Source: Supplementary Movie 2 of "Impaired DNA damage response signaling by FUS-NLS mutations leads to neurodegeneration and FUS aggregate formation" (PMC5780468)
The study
The authors make spinal motor neurons from human induced pluripotent stem cells of ALS patients with mutations in the nuclear localization signal of FUS, and from controls. They grow them in microfluidic chambers, where axons run through narrow channels from the proximal (cell body) side to the distal side, and compare their axons, organelles and DNA damage response.

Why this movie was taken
To film lysosomes at two ages of the culture. Short 150 µm channels were used so that distal axons could be reached at the early age. Lysosomes are stained live with Lysotracker Red DND-99, shown in a blue-to-white display colour. Rows, top to bottom: WT control at 9 days in vitro (DIV9), FUS mutant DIV9, WT control DIV21, FUS mutant DIV21. The related figure's analysis gives the lines as FUS-GFP WT and FUS-GFP P525L; the movie labels do not name the mutation. Left column: distal exit; right column: proximal entry; the middle column has no position label, probably mid-channel. Widefield; 200 frames, about 0.6 s apart, clock 0 to 119.4 s. Scale bar 10 µm.

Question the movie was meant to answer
How do lysosomes move in these axons, and does this differ with genotype, culture age or position along the channel?

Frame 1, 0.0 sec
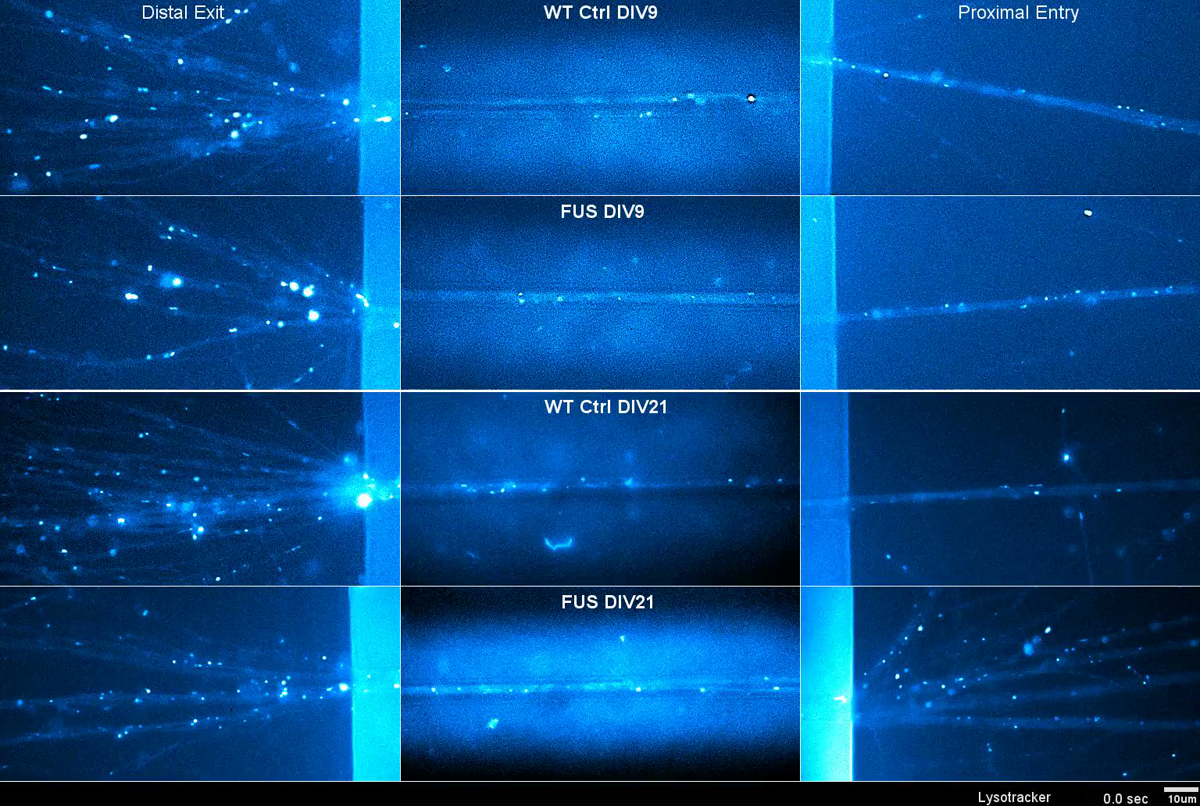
These are human motor neurons whose axons run from the cell-body side through narrow channels to a distal compartment. Lysotracker is a weak base trapped in acidic compartments, so each punctum is a lysosome, late endosome or autolysosome whose proton pump is working. In axons generally, kinesins carry such organelles along microtubules toward the tip and dynein brings them back toward the soma, delivering material for degradation. FUS is a mainly nuclear RNA- and DNA-binding protein, and NLS mutations leave more of it in the cytoplasm. The experiment asks whether this disturbs lysosome traffic, and whether any defect appears with age and in the distal axon first.

At the start, both genotypes have acidic organelles at both ages and all three positions, including the distal axons of the DIV21 mutant, so acidification and organelle supply have not been lost there. The puncta are strung along axon bundles in the channels and spread over fanning axons at the exit. Some distal puncta are large, notably in the DIV9 mutant, and are probably clusters or swollen organelles. More neurites converge on the DIV21 mutant's entry, so raw counts across panels depend partly on axon number. Motility cannot be judged from one frame.

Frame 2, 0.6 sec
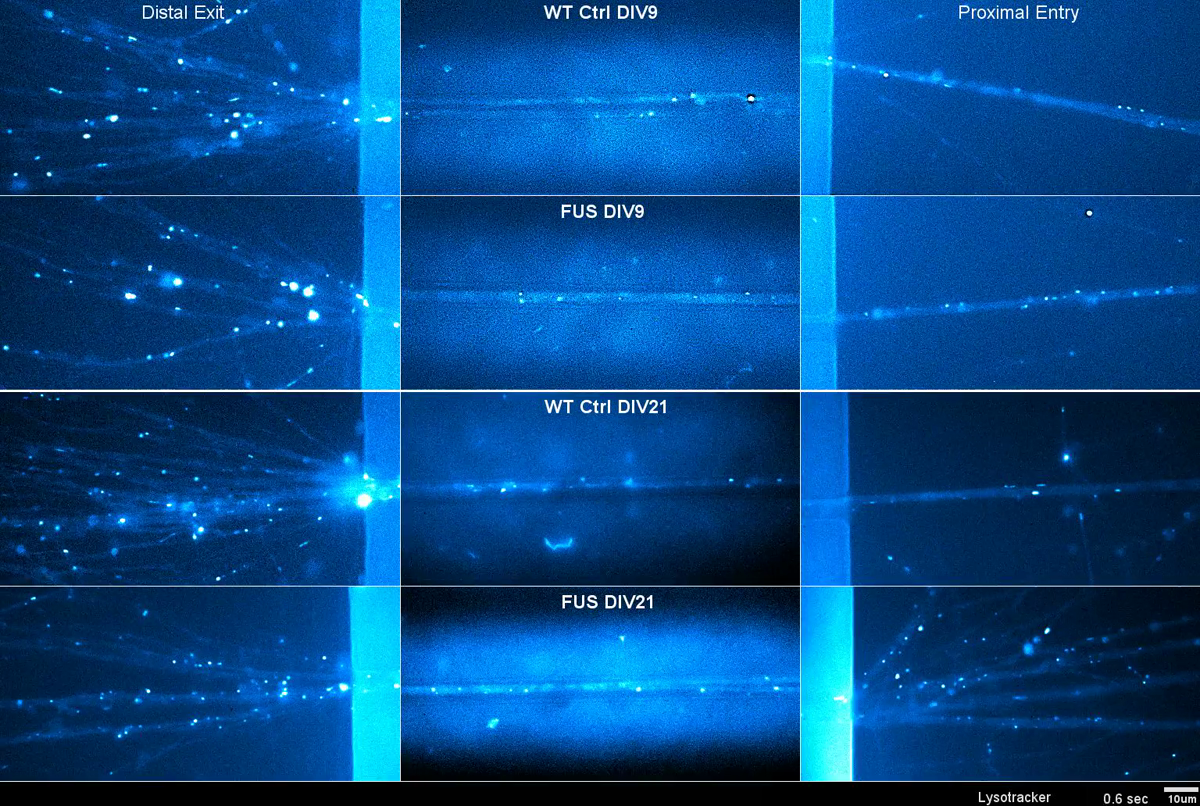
A mobile minority of lysosomes is already running in the distal axons of both DIV9 cultures and the DIV21 control, whereas the DIV21 mutant's distal axons show no mover. In 0.6 s about one distal punctum in ten to one in five leaves its place in the first three panels, the fastest by about 2 to 3 µm and mostly toward the soma. In the DIV21 mutant every distal punctum keeps its position. Retrograde endosomes in other axons average about 1.9 µm/s and reach 5 µm/s [PMC4674899], so dynein could carry these in one frame.

Most other organelles hold still, including the DIV9 mutant's large distal bodies, as docked or pausing ones would. In the DIV21 control's channel, some members of the small cluster slip about 2 µm somaward past brighter neighbours that stay. One punctum in the DIV9 mutant's channel sits about 1 µm nearer the distal side, and another moves about 1 µm somaward.

A single step cannot separate a blocked axon from one between runs, so the stillness of the DIV21 mutant's distal end is only a first hint.

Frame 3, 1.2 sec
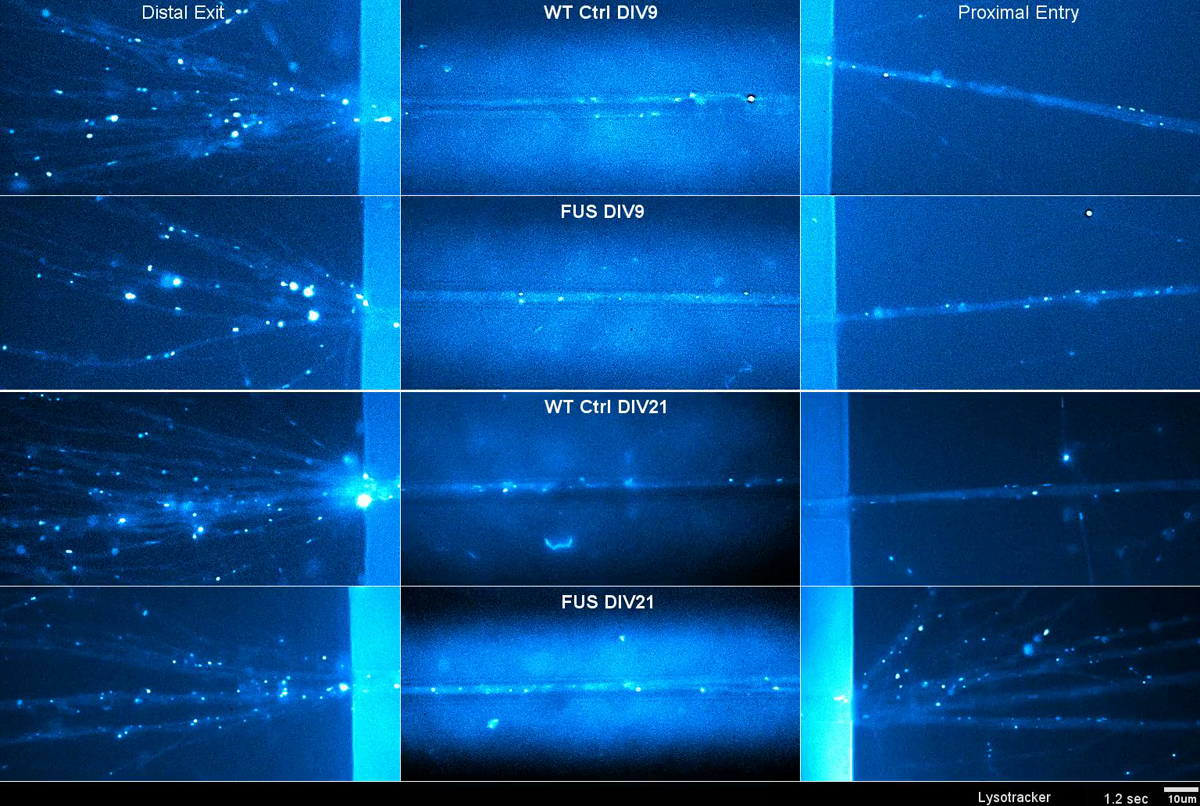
The runs that began in the last frame continue on the same headings, so they are transport and not flicker. In the distal axons of the control and mutant at DIV9 and of the control at DIV21, several lysosomes make a second step of about 2 to 3 µm, nearly all toward the soma, as dynein cargo would. About a fifth to two fifths of the distal puncta there have left their starting points in 1.2 s. In the DIV21 mutant's distal axons essentially none has.

The channels show the same mixture. In the DIV9 control, one lysosome in the lower strand stretches and advances nearly 2 µm somaward while its two distal neighbours hold still, which excludes stage drift. In the DIV9 mutant, one organelle has moved about 1.5 µm distally and another about 1.5 µm somaward, so both headings are in use, while the closely paired organelles nearer the exit stay. Members of the DIV21 control's channel cluster keep sliding somaward past fixed neighbours. The DIV21 mutant's bright channel organelles hold their places, although a faint one may be moving somaward.

The distal difference at DIV21 fits fewer mobile organelles, but 1.2 s could still be a shared pause.

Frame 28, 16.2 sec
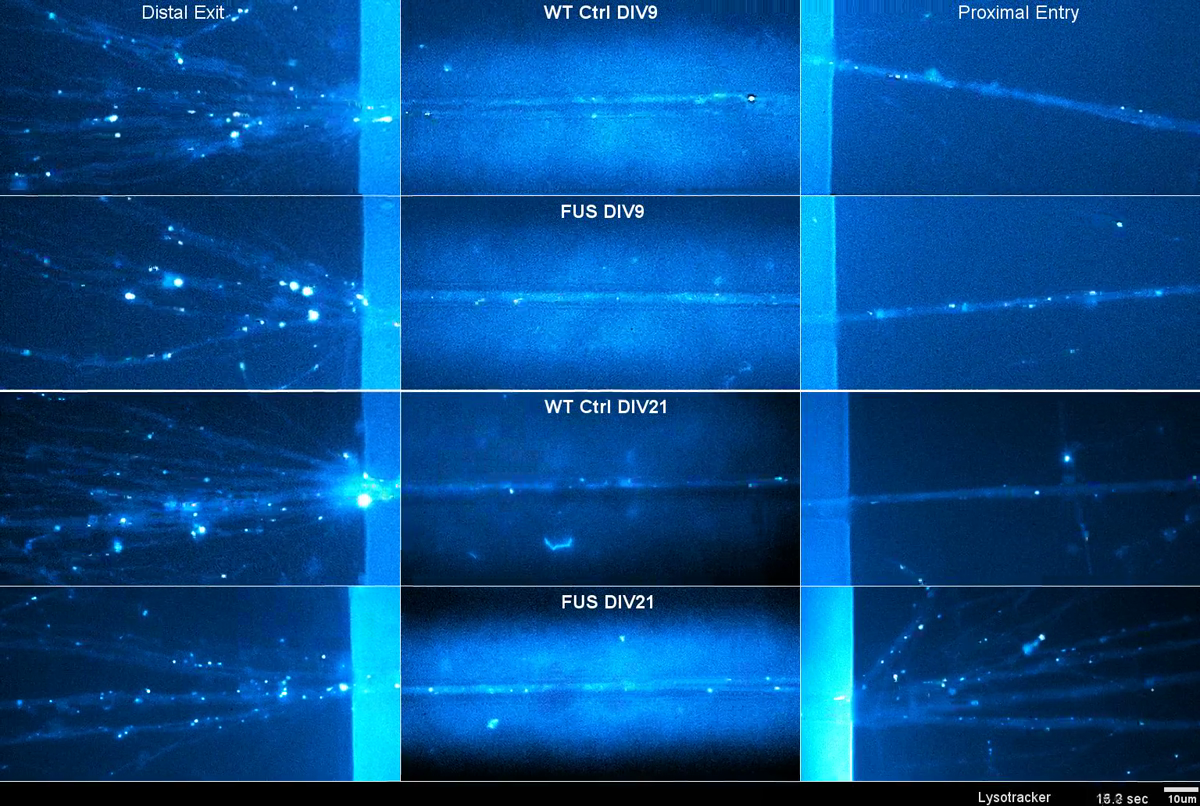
The distal axons now differ clearly. In both DIV9 cultures and the DIV21 control, only about a third to a half of the distal acidic organelles are still where they were at the start. In the DIV21 mutant about 95% are. Its entry is different: almost half of the organelles there have changed position, so dye, focus and the cells' motors are not failing everywhere. The mutant's distal organelles have lost motility, while lysosomes nearer the soma still move.

In the DIV21 control's channel, the cluster thins to little more than one organelle that stays, as its other members move on, and a bright one near the entry travels about 15 µm somaward. The DIV21 mutant's bright channel organelles stay within a few micrometres, but a faint one runs about 30 µm somaward, so transport in the channel is reduced and not stopped. Organelles also redistribute in both DIV9 channels.

At the DIV9 mutant's entry, an isolated punctum moves about 10 µm away from the channel, mostly within the first 12 s at up to about 1 µm/s, and then stops. Its straight path suggests a thin neurite and a motor-driven run. The DIV9 mutant's large distal bodies stay parked.

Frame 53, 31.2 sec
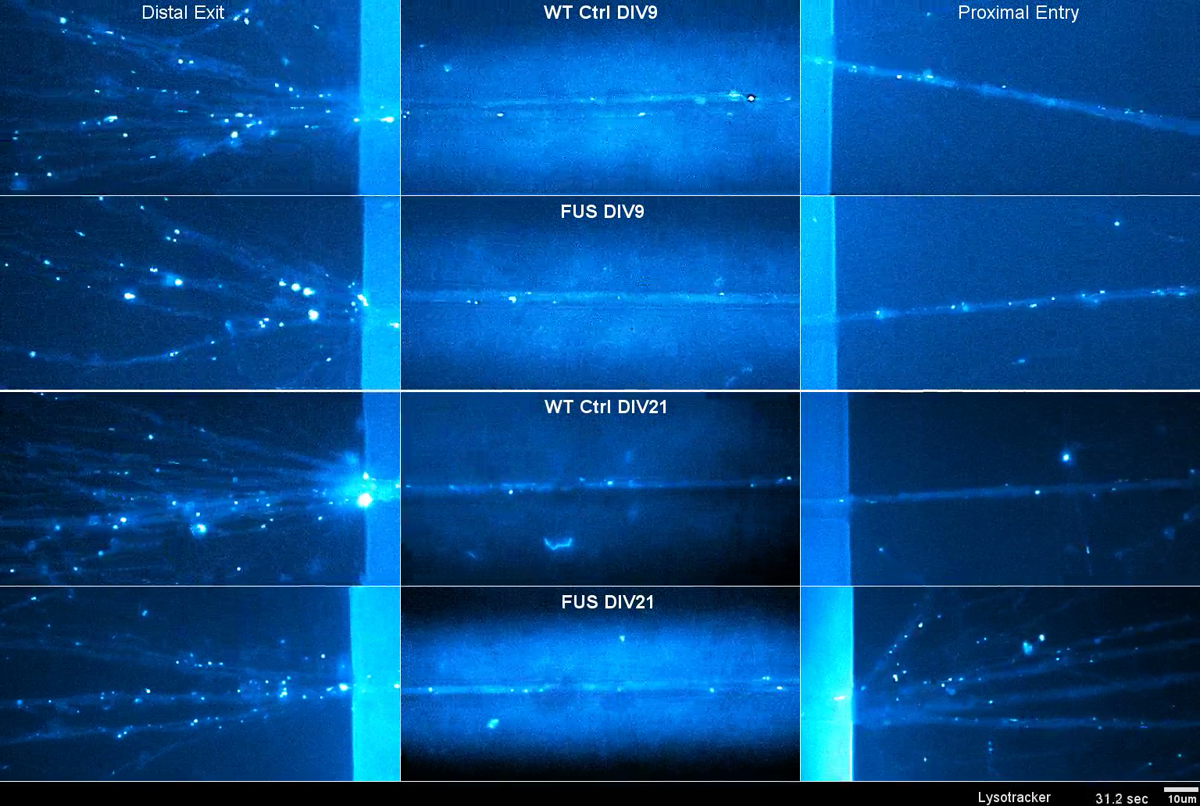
Lysosomes in the channels pause for many seconds and then burst along the axon. In the DIV9 control's lower strand, one waits near the exit until about 22 s and then covers about 22 µm somaward in roughly 5 s. A second leaves its parking place at about 20 s and moves 13 µm in the same direction at just over 1 µm/s. Both can be followed throughout, and both headings fit dynein.

In the DIV21 control, one channel organelle stays fixed while another runs about 15 µm distally toward the exit in 6 s, as kinesin cargo would. So the control's older channel still carries long runs. The DIV21 mutant's bright channel organelles remain almost in place.

The distal contrast persists: about nine in ten puncta in the DIV21 mutant's distal axons keep their positions, against about a third to a half in the other three panels. At its entry only about 40% do. A general failure of the older mutant cells would have stopped both ends, so the defect is in the distal axon.

The DIV9 mutant's isolated punctum at the entry is in a long pause, and its large distal bodies stay parked while smaller organelles pass.

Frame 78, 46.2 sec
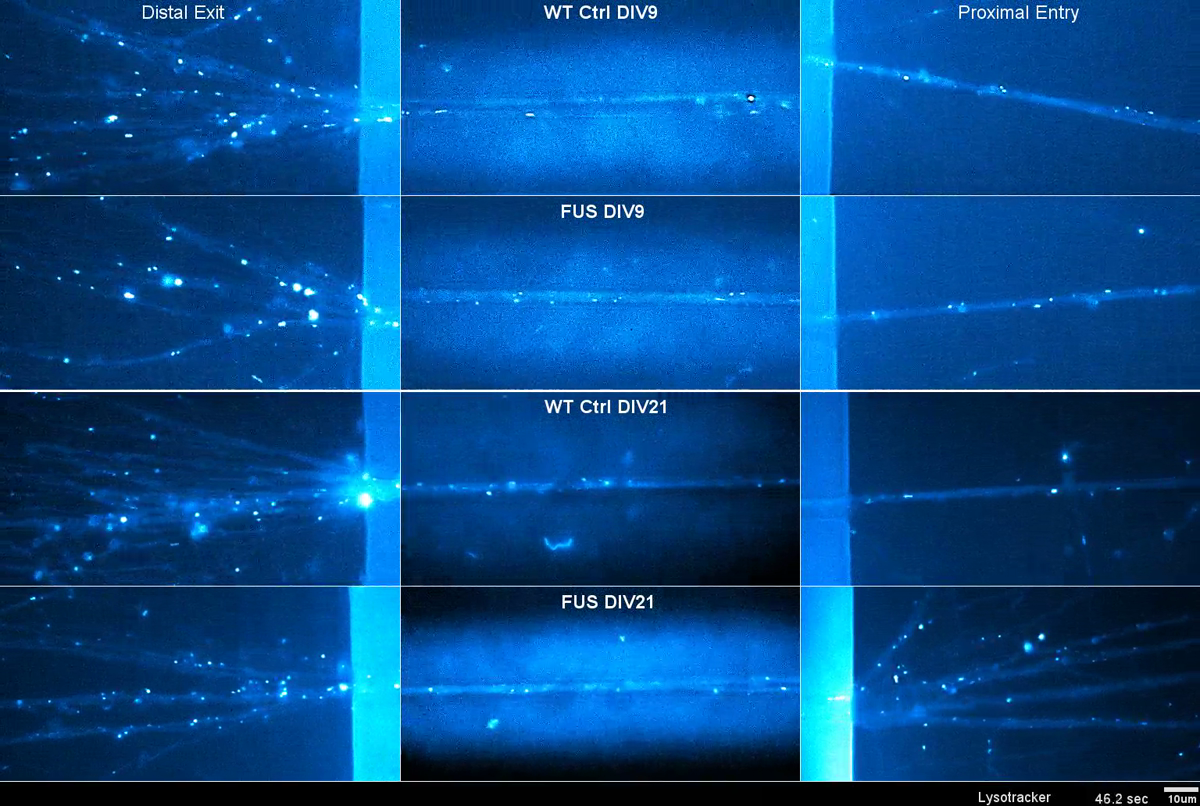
Individual lysosomes show the stop-and-go cycle of motor-driven cargo. In the DIV9 control's channel, one in the lower strand waits several seconds, runs about 9 µm somaward in roughly 6 s, then stops. The DIV9 mutant's isolated punctum at the entry behaves similarly, covering about 7 µm on its old heading in a burst of over 1 µm/s before pausing again. In the DIV9 mutant's channel, an organelle leaves the small cluster and travels more than 25 µm somaward. Pause, run and pause on one heading fit dynein engaging and releasing.

In the DIV21 control's channel, a bright organelle moves about 6 µm distally within 2 s, probably on kinesin, while a fainter one runs more than 20 µm somaward.

The DIV21 mutant's channel holds its bright organelles within a micrometre or two. Its distal axons are stiller: over 90% of their puncta keep their places, whereas about half or more of those in the other three distal panels are replaced. A rare exception creeps distally at only about 0.2 µm/s. Its entry continues to exchange organelles. Mutant FUS therefore spares long runs at DIV9, but by DIV21 the mutant's distal axons carry almost none.

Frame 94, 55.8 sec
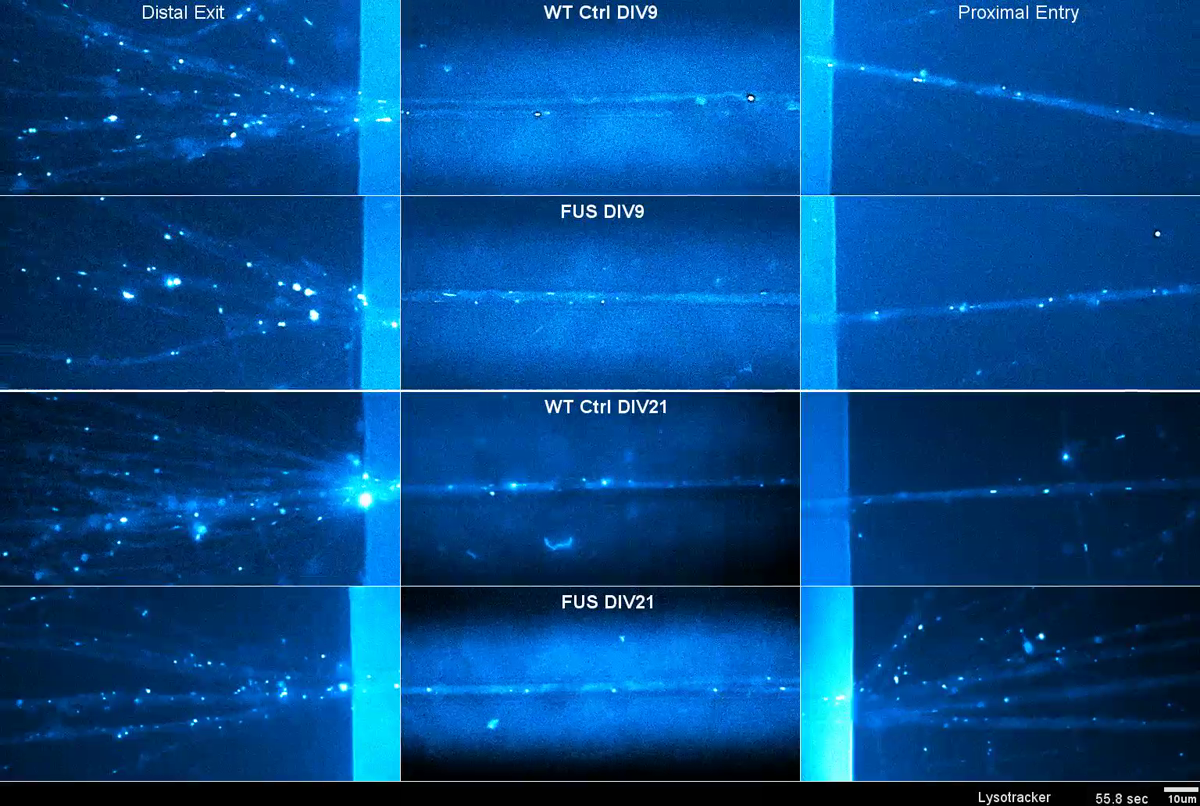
Lysosomes pass each other on the same axon, one parked and one running. In the DIV9 control's lower strand, an organelle that had waited near the exit runs about 33 µm somaward in under 10 s and overtakes a bright one, which steps forward a few micrometres and slips back. In the DIV9 mutant's channel, the puncta again take up a new arrangement, so mutant FUS is not blocking traffic at this age.

At DIV21, the control's brightest channel organelles shift little, but faint ones make somaward runs of about 15 µm past them. The mutant's channel also keeps its bright organelles in place while a faint one advances about 9 µm. In the distal axons the genotypes separate: nearly 90% of the DIV21 mutant's puncta stay, against 40 to 50% in the other three panels.

At the DIV21 control's entry, an organelle leaves a bright body beside the axon and runs about 18 µm along a straight oblique line in a few seconds, stretched along its path. It is probably in a thin crossing neurite. The DIV9 mutant's isolated punctum likewise pauses and then runs almost 5 µm on its old line. Both look motor-driven.

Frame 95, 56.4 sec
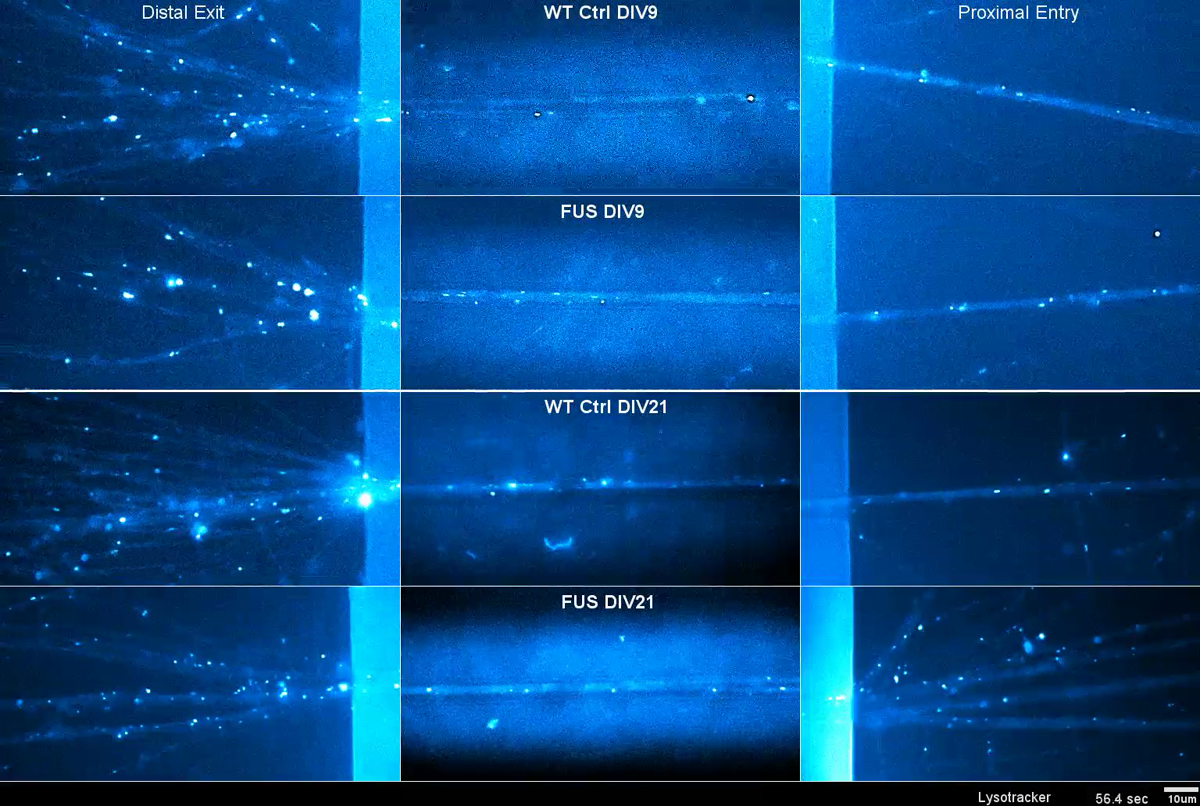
In the young mutant axons, a subset of lysosomes is running toward the soma while others nearby stay parked. In the DIV9 mutant's channel, an elongated signal near the exit separates into two puncta as the more somaward one moves ahead. Two more puncta on the same side of the bundle advance by about 2 to 4 µm. Organelles along its other edge hold still, so stage drift cannot explain this.

The shared direction fits dynein, and the elongated shapes fit movement during the exposure. The steps imply about 3 to 6 µm/s, at or above the top of the range for retrograde endosomes in other axons [PMC4674899], so the longest may be a mismatch. Nothing here suggests a transport block in the mutant at DIV9.

Even in 0.6 s, about a fifth of the DIV21 control's distal puncta shift, as do some in the DIV9 panels, and none of the DIV21 mutant's does. The bright channel organelles in both controls and the DIV21 mutant stay in place, as does the DIV9 mutant's isolated punctum; in the channels that may only be a pause. In the DIV9 control a faint organelle beside the bright one keeps moving somaward.

